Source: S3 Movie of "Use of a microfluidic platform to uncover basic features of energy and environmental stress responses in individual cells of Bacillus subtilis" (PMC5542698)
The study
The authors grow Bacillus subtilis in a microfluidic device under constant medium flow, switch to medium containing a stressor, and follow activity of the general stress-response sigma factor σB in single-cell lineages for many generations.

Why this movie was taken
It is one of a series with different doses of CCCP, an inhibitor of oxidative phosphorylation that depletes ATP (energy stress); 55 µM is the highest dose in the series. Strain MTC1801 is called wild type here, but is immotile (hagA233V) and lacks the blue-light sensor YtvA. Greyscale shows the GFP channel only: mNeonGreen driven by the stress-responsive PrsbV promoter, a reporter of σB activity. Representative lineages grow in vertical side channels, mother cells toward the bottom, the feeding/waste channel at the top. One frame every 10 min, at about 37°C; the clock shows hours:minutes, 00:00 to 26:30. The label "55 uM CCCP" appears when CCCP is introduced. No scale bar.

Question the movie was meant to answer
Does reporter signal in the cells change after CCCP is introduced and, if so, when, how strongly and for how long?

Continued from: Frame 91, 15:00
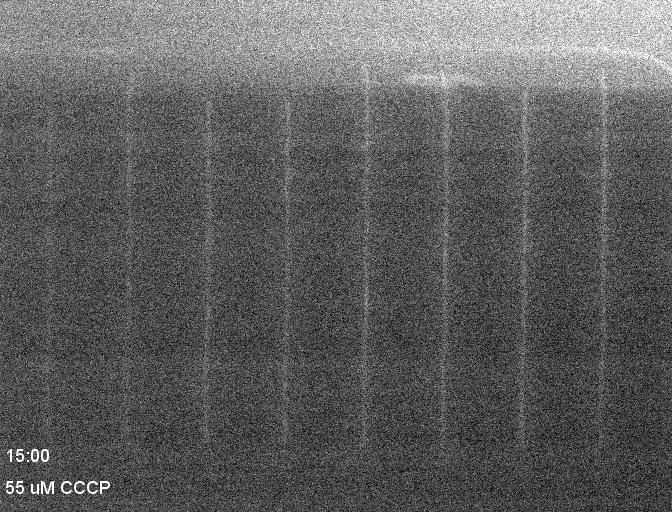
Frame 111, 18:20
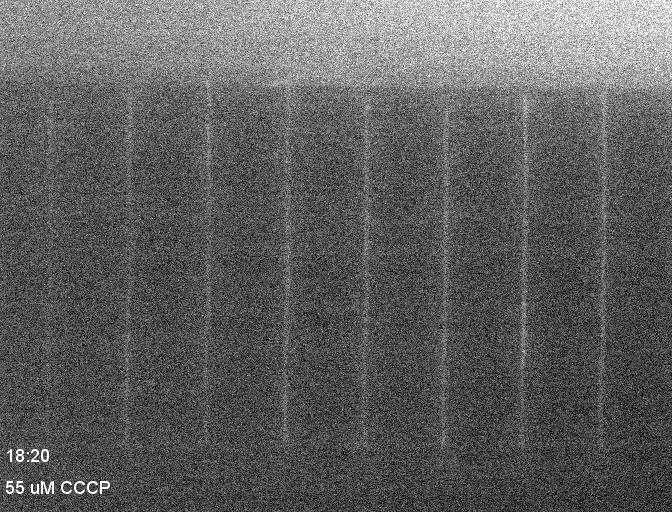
Most lineages are holding σB activity low about 11 hours into continuous CCCP, with only occasional local pulses. PrsbV reporter stays weak in the first five files, and the sixth shows only a faint passing rise around 16:30. Sustained CCCP therefore no longer drives the strong, widely shared responses of the first hours, probably because the cells have adjusted their energy balance or RsbW again holds σB.

The eighth lineage gives the clearest pulse. Its closed-end cell brightens from about 16:00 and stays bright to 16:40, then the bright stretch lengthens, fades and moves steadily outward through the middle of the channel by 17:20–17:30. The bright stretch near the open end at 17:50 is the same cells' descendants, which have left by 18:20. One brief pulse in the mother is thus diluted, inherited and exported over about two hours. By 18:20 the seventh file has a brighter stretch above dimmer closed-end cells, so activation is not confined to the mother.

Files still lose and regain their outer ends, indicating continued growth, and the long chain from beyond the eighth file has gone.

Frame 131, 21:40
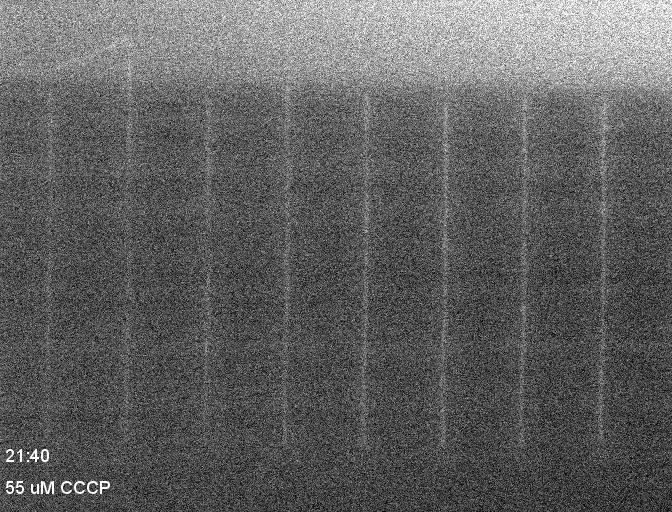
The cells still fire isolated σB pulses, now up to about 14 hours into continuous CCCP, while most lineages stay near their low level. The clearest pulse is in the sixth lineage: its closed-end cell or cells brighten from about 18:40, and PrsbV reporter is strong by 19:30. They elongate slowly while brightening, doubling in about an hour. The bright stretch then more than doubles in length by 20:00 and again by 20:30, fading as it spreads. Stable mNeonGreen is probably being shared among descendants after promoter output has fallen. These cells therefore return to doubling about every 25 minutes; unlike the eighth file's earlier near-arrested mother, they recover from strong σB activity.

In the seventh lineage, a short bright stretch above dim closed-end cells at 19:30 then lengthens and moves outward similarly. The eighth lineage has bright cells only at its open end at 20:00, which are gone by 20:30, probably exported. The lack of synchrony under shared medium favours cell-intrinsic fluctuations in ATP or RsbW–RsbV balance.

The second lineage loses its closed-end cells between 20:40 and 20:50, probably by lysis, and has largely grown back by 21:10. By 21:40 all eight files are weak again, and the second trails a bent chain.

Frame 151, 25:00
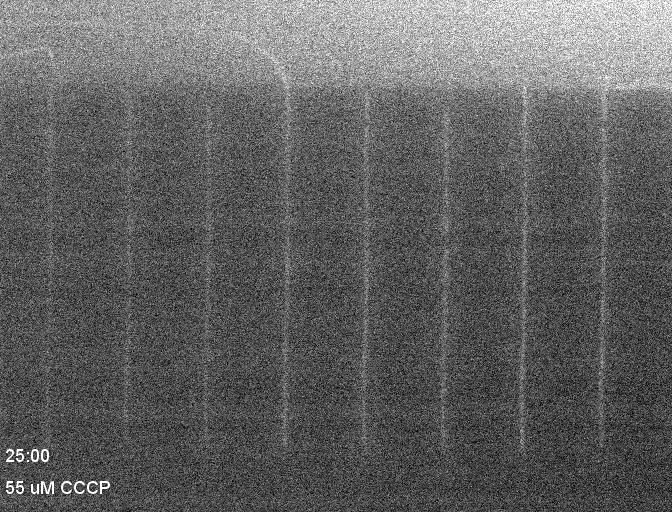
The cells keep σB activity low nearly 18 hours into continuous CCCP, and no strong or shared response appears. The PrsbV reporter stays weak in all eight files, with only small local rises. A short stretch of the seventh lineage, some way out from the closed end, is brighter at 22:10 and has blended into a longer, fainter signal by 22:50. The third is slightly brighter near its closed end at 22:50, and the fifth partway along at 23:30–23:50. Each bright stretch moves outward and fades within about half an hour, as growth near the earlier rate would produce, so these are probably weak σB pulses in single cells or short lineages.

The fifth lineage's closed-end cell, slightly brighter than its neighbours at 24:20, is gone by 24:30. Dilution cannot act so fast and descendants block the exit, so it probably lysed; the cells above grow back down to the closed end by about 25:00.

Growth continues: the fourth lineage extends a flow-bent chain that is longer at 25:00 than at 24:30, and the first now trails one too. The cells therefore probably maintain enough ATP, or enough RsbW control, to grow without sustained σB activity.

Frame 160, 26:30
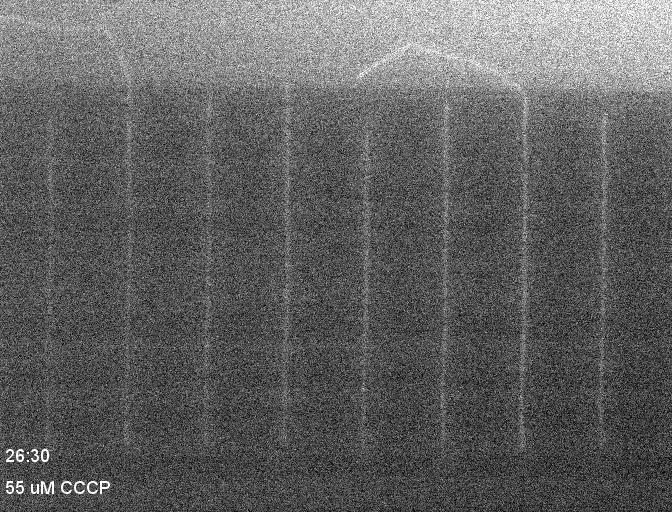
The cells end the movie still growing fast with σB activity low, about 19 hours into continuous CCCP. PrsbV reporter stays weak in all eight files, and no clear new pulse appears.

The eighth lineage shows the growth best. A dark gap opens in it by 25:20, and its inner edge moves outward about 1.3-fold every 10 minutes until 25:40, so cells below double in roughly 25 minutes. The gap keeps nearly the same length, then is gone by 26:00, probably pushed out. A lysed or non-growing, reporter-less cell would behave this way, but empty space between separated cells remains possible. The seventh lineage extends a long chain between 26:20 and 26:30, also consistent with rapid growth.

Overall, σB responded within an hour of CCCP, pulsed strongly but unevenly for nearly five hours, then fell to sporadic local pulses. Restored ATP balance or RsbW control probably explains this adaptation; neither was measured here.

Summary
*B. subtilis* normally holds σB inactive on RsbW. From other work, falling ATP lets RsbP/RsbQ dephosphorylate RsbV, which captures RsbW and frees σB to transcribe its own operon. Stable mNeonGreen from PrsbV records that activity, while growth dilutes the reporter and pushes descendants out.

For about seven hours the lineages grew with a faint, nearly flat signal, doubling about every 25 minutes, with a few weak spontaneous pulses. CCCP arrived at 07:20. Growth slowed to 7–9% per 10 minutes at 07:40–08:10 while σB switched on; all eight lineages peaked at 08:20, then faded to about 1.6 times their pre-stress level by 09:30 as growth recovered. Two more shared rises, peaking near 10:10 and 11:00, coincided with or followed renewed slowdowns at 09:40–10:00 and 10:40–10:50. By 12:00 signal was nearly back to baseline, the fourth lineage keeping most. Later pulses were local, such as the sixth lineage's at 18:40–20:30. At 26:30 the cells were growing fast with low signal. Adaptation probably reflects recovered ATP or renewed RsbW control.

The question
Yes: PrsbV reporter rises after CCCP, slightly at 07:40 and clearly in all eight lineages by 07:50–08:00, 30–40 minutes after arrival. Averaged over the files, signal peaks at about 3.3 times its pre-stress level at 08:20, then about 3.0 times at 10:10 and 2.7 at 11:00, patchily along each file. The three rises end by about 12:00, nearly five hours in. Sporadic local pulses follow, with no sustained activation by 26:30.

Timing and duration are clear; strength is relative, because the faint baseline may include autofluorescence and there is no calibration. Companion movies help: vehicle alone gives no shared rise, cells lacking RsbP scarcely respond to 55 µM CCCP, and 25 and 40 µM each give one shared rise. Compare 00:00 with 08:20 (first peak), 09:30 (partial fall), 10:10 and 11:00 (later peaks), 12:30 and 26:30 (baseline). The cause of adaptation needs other data.

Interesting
1. The second and third rises followed growth slowdowns, as the first did. At 09:40–09:50 loose cells in the feeding channel stood still and a chain pointed straight outward, so flow probably stalled; evidence for 10:40 is weaker. Passing ATP dips from interrupted supply could trigger the repeats, which the 25 and 40 µM movies lack; from other work, energy stress can give either a single pulse or repeated stochastic ones (PMC10431680). Confidence is moderate for the slowdowns, low for cause. An ATP sensor with a flow tracer, plus deliberate flow pauses with and without CCCP, would test it.

2. The eighth lineage's mother, or closely paired cells, became very bright, nearly stopped elongating, then vanished between 10:00 and 10:10. The sixth's closed-end cell was lost by 10:00, the second's by 20:50 and the fifth's by 24:30, each followed by neighbours refilling the space. Disappearance is certain; lysis is likely. Similar losses occur in the vehicle movie, so CCCP need not be the cause. Phase imaging, a membrane-integrity dye and a *sigB* mutant would test whether severe energy loss or strong σB contributes.

3. Late pulses stayed within one lineage. The sixth's cells grew slowly while brightening, then doubled about every 25 minutes as signal faded. Cell-intrinsic RsbW–RsbV or ATP fluctuations probably trigger reversible activation. Confidence is moderate for locality, low for cause. Test with ATP-sensor and PrsbV co-imaging, comparing *rsbP* mutants and matched CCCP-free runs.

